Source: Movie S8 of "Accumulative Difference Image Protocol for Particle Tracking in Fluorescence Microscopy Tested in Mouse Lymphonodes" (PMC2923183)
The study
The authors develop a particle tracking algorithm for noisy fluorescence images and test it on lipid nanoparticles in cultured cells and on lymphocytes in mouse lymph nodes.

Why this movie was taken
It is one of the lymphocyte examples. Labelled NK or T cells (which of them is not stated for this movie) were injected into BalbC mice whose dendritic cells express GFP; about 24 h later the lymph nodes were removed, kept at 37°C in oxygenated solution and imaged by two-photon microscopy, 50-200 µm deep. Each frame is a 2D projection of a volume (10 planes, 5 µm apart). Single panel, inverted grey: fluorescence is dark on a light background. The green line is drawn by the software, not fluorescence: it is the reconstructed path of one tracked cell, and dark to light green codes early to late time. Matching figure field: 230 × 230 µm. Volumes took 16-35 s and recordings typically 60-90 min; the exact interval here is not given.

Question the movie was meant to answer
How does the tracked lymphocyte move, does it meet other cells, and does the drawn path match it?

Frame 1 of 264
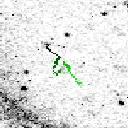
The tissue is a living lymph node, where lymphocytes crawl by actin-driven amoeboid motion through a packed meshwork of stromal fibres and dendritic cells. In other work, T cells here average about 10 µm/min with frequent turns [PMC4865483]; in explanted nodes like this one, T cells kept that speed, and resting NK cells were also highly motile, making mostly brief contacts with dendritic cells [PMC5009809]. Chemokines, the stromal scaffold and contact with other cells shape such paths. This movie tests how one transferred NK or T cell travels and whether it stops or turns on meeting a neighbour.

At the start, a few labelled lymphocytes lie scattered and mostly apart, as compact bodies about 8-10 µm across if the field is 230 µm wide. Most cells in the node are unlabelled, so the pale space between them is crowded tissue. The broad, mottled signal in one corner carries oblique streaks, so it is probably fibrous tissue such as capsule or trabecular collagen, though autofluorescence and dendritic-cell GFP could contribute; a single channel cannot separate them.

The tracked cell is probably the faint smear at the early end of the path, dim perhaps because it sits at the edge of the imaged volume. The whole path is already drawn, so it serves as a prediction: a fairly direct run, a hooked detour, then another run, ending roughly 90 µm away. No motion or contact can be judged yet.

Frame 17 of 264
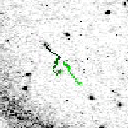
The lymphocytes are mostly lingering rather than migrating fast. The tracked cell is still at the early end of its path; its faint smear is now a somewhat more distinct small body, which supports the earlier identification. It may have shifted slightly in depth, but it has not yet begun the drawn run, and no labelled neighbour touches it.

Its nearest labelled neighbour also barely moves, while a cell far above it creeps about 8 µm and one of the pair beside the mottled region about 6 µm, in different directions, so tissue drift alone does not explain these steps. If each volume took 16-35 s, that is only 1-2 µm/min net. Such slowness could reflect cells held by unlabelled partners or dendritic cells, weakly polarised cells, or the state of the explant; because T cells and resting NK cells can both move fast in explanted nodes [PMC5009809], it does not tell which type this is.

Below the late end of the path, a faint patch sharpens into a dark, compact cell, with only a small sideways shift. A lymphocyte has probably crawled into the imaged volume from above or below.

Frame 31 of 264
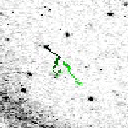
The tracked lymphocyte is still confined near its starting point. Its body becomes darker and more compact and advances only about 4 µm onto the first stretch of the path. If volumes took 16-35 s, that is roughly 0.5-1 µm/min, far below free T-cell cruising. The darkening suggests that more of the cell now lies within the imaged depth, although the dark early end of the path overlaps it. It touches no labelled cell, so an unlabelled partner or a weakly polarised state could be holding it.

The lower cell of the pair beside the mottled region stretches to about 15 µm, then rounds up again, having shifted about 5 µm toward that region. This probably reflects an amoeboid extend-and-contract cycle; contact with a dendritic cell cannot be established. Its partner and the tracked cell's nearest neighbour barely move.

The faint cell far to the side of the path's late end fades out, probably by leaving the imaged depth, which shows that some migration is hidden in the projection.

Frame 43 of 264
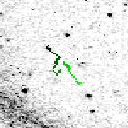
The tracked lymphocyte still creeps rather than runs. Its dark body slides roughly 6-7 µm further along the drawn line, in the predicted direction, so the path fits so far. If volumes took 16-35 s, that is about 1-2 µm/min. The dark line overlaps the cell, so its polarity cannot be read, and no labelled cell touches it. Its nearest labelled neighbour stays put.

The cell beyond the path's late end is more active: it changes shape, stretching and compacting again, and ends about 7 µm closer to the path. This probably reflects weakly persistent amoeboid crawling. About 28 µm below it, another lymphocyte appears faintly and darkens almost in place, probably entering the imaged depth. The gap between them at first appearance argues against division.

Beside the mottled region, the upper cell of the pair fades late on with little sideways movement, probably leaving the imaged depth, while its partner stays bright and nearly stationary. These opposite changes suggest individual vertical movement rather than a uniform focus shift, so flat paths underestimate migration.

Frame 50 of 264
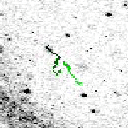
Individual lymphocytes are switching between crawling and lingering independently of one another. The most mobile is the cell beyond the path's late end, which moves about 8 µm sideways in one consistent direction, faster at first and then slowing. If volumes took 16-35 s, that is roughly 2-4.5 µm/min. Earlier I called its crawling weakly persistent, but this run shows that it can hold a direction for 2-4 minutes. The lymphocyte below it shifts only 1-2 µm, so the gap between them widens slightly.

The cell beside the mottled region lengthens and slides about 4-5 µm away from that region, reversing its earlier approach. A faint extension on its trailing side at the end could be a uropod not yet retracted, though the resolution is too coarse to be sure. A stable attachment to something in the mottled region is therefore unlikely.

The tracked lymphocyte creeps only about 3 µm: a grey smear still surrounds the first stretch of its path, with no labelled partner. Its nearest neighbour also stays put, so tissue drift cannot explain the other cells' runs.

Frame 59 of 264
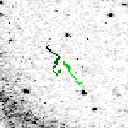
The tracked lymphocyte appears to be slipping toward the edge of the imaged depth while it keeps creeping. The grey body around the first stretch of its path weakens early and becomes a faint haze by the end, while its nearest labelled neighbour stays dark and shifts only about 1 µm, so bleaching or general dimming is unlikely. The haze edges some 3-4 µm further along the line and now lies about 15 µm from the start, roughly halfway to the first bend, so this is slow creeping rather than a clear run.

The lymphocyte beyond the path's late end turns from its sideways run and creeps about 5-6 µm toward the path, roughly 1-2.5 µm/min if volumes took 16-35 s. The one below it shifts 3-5 µm in a broadly similar direction. Shared local guidance or slight local tissue movement could explain this, as could chance.

Beside the mottled region, the cell loses its faint trailing extension early, which fits uropod retraction. It later lengthens briefly toward that region and compacts again, with only about 2 µm net shift: shape cycling without productive migration.

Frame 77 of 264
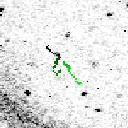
The tracked lymphocyte covers the rest of the first stretch and reaches the first bend of its path. It stays a faint haze as it slides along the line, then clearly darkens close to the bend, about 27 µm from the start, as it returns into the imaged depth. It gains some 12-14 µm, roughly 1-3 µm/min if volumes took 16-35 s, which is its first sustained advance. Meanwhile its nearest neighbour fades slightly almost in place, so a uniform change in focus or labelling is unlikely. They remain well apart.

The cell beyond the path's late end creeps about 6 µm toward the mottled region, reverses, and finishes only about 3 µm from where it began, which looks like local probing. The cell below moves about 6 µm the opposite way, weakening the idea of shared guidance.

Beside the mottled region, the lymphocyte stays elongated, then rounds up with a small late shift. A diffuse body beside the path shifts perhaps 20 µm, possibly a migrating cell at the edge of the imaged depth.

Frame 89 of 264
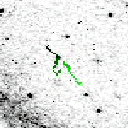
The tracked lymphocyte lingers at the first bend of its path, where the direction turns. Its dark body broadens on the outer side of the bend, then crosses the line toward the next stretch, slipping about 4-5 µm, roughly 1 µm/min if volumes took 16-35 s. It may be repolarising or held by an unlabelled partner; no labelled cell touches it. Its nearest labelled neighbour darkens again and shifts only about 1 µm, and they remain some 40 µm apart. That earlier fading was therefore probably a brief vertical excursion.

The lymphocyte beside the mottled region creeps about 6 µm along its margin, mostly early, then stays elongated nearly in place before rounding up. The cell beyond the path's late end shifts about 3-4 µm in a similar direction. Other cells move only 1-2 µm, so slight tissue drift may contribute but does not explain the larger shift.

A diffuse body on the far side of the path moves steadily, about 8 µm away from it while staying faint, which supports a lymphocyte crawling at the edge of the imaged depth.

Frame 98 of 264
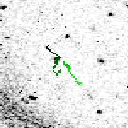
The lymphocytes keep alternating between lingering and crawling, each on its own schedule. The tracked cell is still at the first bend. Its grey body shifts only some 3-5 µm, mostly from one side of the drawn line to the other and slightly into the next stretch. This could be slow repolarisation or crawling around a local partner, but the line hides its shape and no labelled cell touches it.

The lymphocyte beside the mottled region rounds up no further. It stretches to about 15 µm and then slides about 7 µm along the margin, mostly late and while elongated, as expected when protrusion is coupled to forward movement. If volumes took 16-35 s, it averages roughly 1.5-3 µm/min.

The faint body on the far side of the path darkens early, then moves about 4-5 µm further away, strengthening its reading as a lymphocyte entering the imaged depth. The cell beyond the path's late end fades almost in place, probably leaving that depth. These opposite changes, with the tracked cell's neighbour nearly still, argue against uniform focus or tissue drift.

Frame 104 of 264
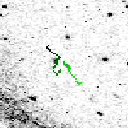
The lymphocyte on the far side of the path is now the best example of sustained crawling. It stays dark and advances about 8 µm farther from the path in small, fairly steady steps, roughly 2-5 µm/min if volumes took 16-35 s. This confirms a migrating cell that now lies well within the imaged depth, and it holds its direction as a polarised amoeboid cell would.

The tracked cell still lingers just past the first bend. Its grey body slips perhaps 3-4 µm into the second stretch, in the drawn direction and without a labelled partner. Its nearest neighbour weakens and shifts only 2-3 µm, probably another small excursion in depth.

The lower cell beyond the path's late end first holds still, then thins, stretches obliquely and creeps about 4 µm away from the path, mostly late. Beside the mottled region, the lymphocyte shortens early and then stays put, so its slide along the margin has paused. These independent movements argue against shared tissue drift.

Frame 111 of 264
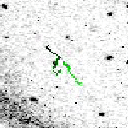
The tracked lymphocyte is probably edging down the second stretch of its path. Its body now shows as a darker patch beside the line, some 4-5 µm further in the drawn direction, or roughly 1-2.5 µm/min if volumes took 16-35 s. It still touches no labelled cell, and its nearest neighbour stays put and dim.

The lymphocyte on the far side of the path keeps crawling away, covering about 8 µm again. It advances slowly at first and faster toward the end, alternating between elongated and compact shapes, which fits repeated protrusion followed by retraction of the rear.

The lower cell beyond the late end recovers from its oblique stretch, rounding up early with only 2-3 µm of further shift, so that stretch was probably one extend-and-contract step. The cell beside the mottled region also shortens but barely moves: its shape changes are not now coupled to net migration. With several cells this still, tissue drift cannot explain the far-side cell's run.

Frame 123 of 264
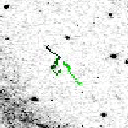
The tracked lymphocyte continues down the second stretch of its path in a step rather than a smooth glide. Its body stays partly hidden by the line at first, shifts quickly to the outer side of the approaching hook, then nearly stops as a dark, compact patch. It gains about 5-7 µm, or 1-2 µm/min if volumes took 16-35 s, in the drawn direction. This pause-and-step rhythm fits cycles of protrusion and contraction. No labelled cell touches it, so an unlabelled partner or local stromal guidance could lie behind the coming turn.

The far-side lymphocyte crawls another 8 µm or so away, after an early pause. It elongates during the fastest phase, then keeps creeping, so its polarity has persisted over several intervals.

The tracked cell's nearest neighbour darkens without moving, probably returning more fully into the imaged depth. The cell beside the mottled region makes almost no progress. Several other cells shift 2-4 µm broadly the same way, so slight tissue drift may contribute, but too little to explain the far-side cell's run.

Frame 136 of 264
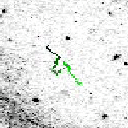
The tracked lymphocyte starts around the hook while slipping towards the edge of the imaged depth. It first stays as a dark, compact body, then briefly stretches sideways off the path and fades quickly to a haze. That stretch fits a protrusion made while turning, but no labelled partner is there. The haze still slides about 8 µm down the outer side of the hook late on, so the drawn turn is supported even while the cell is dim.

The far-side lymphocyte still creeps away, about 6 µm. It dims and nearly stalls first, then regains signal and stretches obliquely as it moves late on. High above the path's start, another cell runs about 9-10 µm early, then slows.

Two more peripheral cells fade, while a faint diffuse body appears beyond the hook. A small axial tissue shift could contribute, more so than earlier, although the fading is staggered. The tracked cell's neighbour ends dark, and the cell beside the mottled region stays dark and shifts only about 2 µm.

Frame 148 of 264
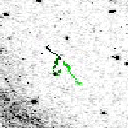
The tracked lymphocyte has probably rounded the outer side of the hook and come back well into the imaged depth. It lingers as a faint haze beside the line, slides downward still faint, then darkens into a compact body at the bottom of the hook. It ends about 8-9 µm on, roughly 1-3 µm/min if volumes took 16-35 s. This supports the drawn detour and my reading of a brief excursion in depth. With no labelled cell touching it, the turn may reflect an obstacle, an unlabelled partner or spontaneous repolarisation.

The far-side lymphocyte nearly stops after its long run. It shortens but finishes with a thin extension on the side facing the path, possibly an unretracted rear. Beside the mottled region, the cell stretches toward that region and then rounds up, shifting only about 4 µm.

A faded peripheral cell darkens and elongates again, while the diffuse body beyond the hook disappears and the tracked cell's neighbour shrinks in place. These opposite changes make a uniform axial shift less likely.

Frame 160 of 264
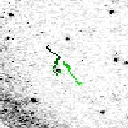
The tracked lymphocyte turns through the bottom of the hook and starts up its inner side, so it is reversing part of its descent. Its body leaves the outer corner early, remains grey and partly hidden by the line, then ends as a darker patch about 6-7 µm away, roughly 1-2 µm/min if volumes took 16-35 s. Having stayed near the imaged depth, it supports the drawn turn better than before. No labelled partner sits there; spontaneous repolarisation or an unlabelled obstacle could explain it.

The far-side lymphocyte also changes direction, losing its thin extension and shifting about 4 µm back toward the path and downward. I called that extension a possible unretracted rear, but it may have been a new front.

Far above the mottled region, a peripheral cell crawls steadily about 8 µm inward, while another below it darkens late almost in place, probably rising or sinking into the imaged depth. The cell beside the mottled region and the tracked cell's neighbour shift only 2-3 µm, arguing against large tissue drift.

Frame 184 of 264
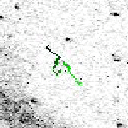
The tracked lymphocyte climbs the inner side of the hook, then dims and carries on as a faint haze into the gap in the drawn path. Its grey body makes little headway for the first third or so of the interval, weakens, and then slides on toward the start of the final run, ending about 10-12 µm further, roughly 1-2 µm/min if volumes took 16-35 s. It is therefore probably skimming the edge of the imaged depth, too dim for the software to mark rather than gone. The haze is faint by the end, so identity is likely rather than certain. No labelled partner is visible beside it.

Movement in depth seems common now. Two lymphocytes on the late-end side of the path fade at different times, while new bodies appear near two margins of the field. The inward-crawling peripheral cell seems to reverse, retreating about 17 µm to the field's edge; the body appearing above it is probably a different cell.

The cell far above the late end creeps about 8 µm, elongating to roughly 15 µm. The tracked cell's neighbour and the cell beside the mottled region make almost no net progress, arguing against wholesale tissue drift.

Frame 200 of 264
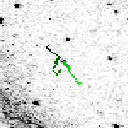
The tracked lymphocyte probably finishes crossing the gap in its path, overshoots, and turns back. Its haze is weakest early in the interval, then brightens just past the start of the final run, on the side facing its labelled neighbour, and darkens there. It then slides some 5-7 µm back onto the line, so the new run begins with a reversal that the drawn path does not show. Because the haze is barely above background for a few volumes, another lymphocyte emerging here is not excluded. The neighbour dims briefly and recovers in place, still almost 40 µm away, so no contact explains the turn.

The far-side lymphocyte, which had crawled away from the path, now compacts and crawls about 11 µm back towards it at a fairly steady pace, roughly 1-3 µm/min if volumes took 16-35 s. The elongated cell above it rounds up, shifting about 5 µm outward, as another body appears nearby.

The cell beside the mottled region darkens and moves about 6 µm. Several cells darken, so a slight axial tissue shift may contribute to these changes in signal.

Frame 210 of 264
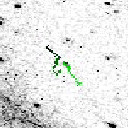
The tracked lymphocyte is probably starting its final run with a short step rather than a sustained sprint. Its dark body settles onto the line and ends about 5-6 µm farther in the drawn direction, roughly 1-2 µm/min if volumes took 16-35 s. This supports its reappearance beyond the gap, though not its identity. Its labelled neighbour flickers and weakens in place, still about 40 µm away, so contact does not drive the restart.

Near the field's edge beyond the late end, another lymphocyte crawls inward about 7-8 µm, mostly late, and finishes stretched with a thin extension on its advancing side, probably a leading protrusion. Beside the mottled region, the cell makes one mid-interval step of about 5 µm along the margin, then pauses.

In the far pair above the late end, the thin body darkens and thickens while its neighbour fades, favouring individual vertical movement over the shared axial shift I considered last time.

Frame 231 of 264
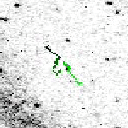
The tracked lymphocyte is still moving slowly into its final run rather than sprinting. Its body stays grey and half hidden by the line for most of the interval, creeping on all the while, then shows as a dark patch beside it, roughly 10 µm further in the drawn direction, or about 1-2 µm/min if volumes took 16-35 s. Its labelled neighbour darkens and compacts almost in place, so contact explains neither pace nor direction.

The peripheral lymphocytes travel more. One at the field's edge, well above the level of the path's start, creeps inward and late on stretches to about 15 µm, as in protrusion-led crawling. Below it, a body moves some 20 µm along the edge toward the mottled region, but fades midway, so it may not be one cell. The lymphocyte near the edge beyond the late end slips out of the field late; the extension I called a leading protrusion therefore did not establish lasting inward polarity.

The cell beside the mottled region rounds up without net movement, which argues against tissue drift.

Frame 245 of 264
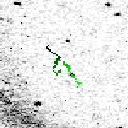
The tracked lymphocyte makes its clearest advance along the final run, again as a step rather than a glide. Its dark body hardly moves at first, then shifts quickly down the line and settles again, ending about 14 µm further in the drawn direction. If volumes took 16-35 s, it averages roughly 2-4 µm/min, with the step itself perhaps 3-7 µm/min, nearer usual T-cell speeds. This rhythm fits a polarised cell alternating between pauses and protrusion-led movement, although the line still hides its shape. No labelled cell touches it and its neighbour stays put, so contact with that cell explains neither pause nor release.

Three other lymphocytes disappear or fade at different times: one beyond the path's late end early, one at the edge near the mottled region soon after, and the stretched edge cell more gradually. Meanwhile the lower cell of the far pair darkens and broadens late. These staggered, opposite changes favour individual movement in depth, though the edge cells may also have left sideways. Beside the mottled region, the cell elongates along its margin but shifts only about 4 µm.

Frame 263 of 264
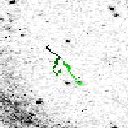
The tracked lymphocyte completes its final run and settles at the late end of its path, so the drawn line fits wherever the cell is clearly visible; across the earlier gap, identity rests on a faint haze. It gains about 18-20 µm, roughly 2-4 µm/min if volumes took 16-35 s, again in steps: an early advance, a slower middle, then a quick late advance. This supports pause-and-step amoeboid motility, now more persistent than in the hook.

During the slower middle, the cell passes another lymphocyte that is darkening from a faint haze almost in place, probably as it enters the imaged depth. Their centres come within about 11-14 µm, little more than one cell diameter, before the tracked cell moves on and leaves them about 22 µm apart. This is its closest labelled approach; there is no arrest or clear touch, and the flat projection cannot say whether they lie at the same depth. Unlabelled partners also remain possible.

The far pair converges from about 25 to 14 µm, mainly because the upper cell crawls toward the lower, but a gap remains. A distant cell heads the other way, while the tracked cell's neighbour stays put and the cell beside the mottled region shifts only about 3 µm, so tissue drift explains neither the convergence nor the final run.

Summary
Lymphocytes search a lymph node by amoeboid crawling through crowded tissue, with signals and cell contacts shaping each path. Here labelled cells mostly crept and paused on independent schedules. The tracked cell crept about 15 µm from its start (frames 1-59), reached the first bend by 77, moved down the second stretch (98-136), rounded the hook (136-160), and dimmed while climbing its inner side. A faint haze then slid across the gap (about 170-190), overshot the start of the final run, turned back onto it by 203, and ran to the late end by 263, fastest after 231.

The drawn path is about 135 µm long for about 90 µm net. At 16-35 s per volume, 264 frames last 70-154 min, giving roughly 1-2 µm/min; usual recording lengths favour the faster end. That is slow beside the 10 µm/min of T cells in similar explants, where resting NK cells are also highly motile [PMC5009809], so it does not identify the cell type. The streaked corner tissue drifts about 7 µm over the movie, in roughly the direction of the tracked cell's net movement, and much of the nearest neighbour's 11 µm shift may be this drift; it is a small part of the tracked cell's journey.

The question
The movie answers partly. The tracked lymphocyte moves in pauses and short steps, with turns at the first bend and hook, a short reversal after the gap, then a more persistent final run (frames 77-203 and 231-263). The path matches its visible body well at frames 77-170 and 200-263, and a faint haze follows it around 50-70. Between hook and final run the haze makes one identity likely, but it is barely above background around 186-189, so this is not proven. One encounter is possible: around frames 249-257 the cell passes a newly emerging lymphocyte at about 11-14 µm between centres, with no arrest or clear touch, and leaves it. Unlabelled or GFP-positive dendritic partners cannot be judged in this single-channel projection, so encounters remain unresolved.

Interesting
First, the tracked cell's motion becomes more persistent after the hook. This could mean release from a local partner or stronger polarisation. I am moderately sure of the speed change, fairly sure of one cell's identity, and unsure of the cause. Denser 3D imaging with an actin reporter and a separate dendritic-cell channel would test it.

Second, the cell beside the mottled region makes small steps that add up to about 37 µm along its margin, or about 30 µm once tissue drift is removed, although I often called it nearly stationary. The region's streaks keep their pattern throughout, so it is probably fibrous, perhaps capsule or trabecula, and its margin could guide or confine the cell; chance direction is the alternative. I am fairly sure of the displacement, not of guidance. Labelling stroma and dendritic cells, imaging collagen, and comparing many cells would test this.

Third, lymphocytes fade and reappear at different times, suggesting frequent vertical migration that flat paths miss; the tracked cell does so several times while its haze keeps advancing. I am moderately sure; focus shifts or labelling changes could contribute. Tracking in the original volumes, with fixed landmarks, would settle it.

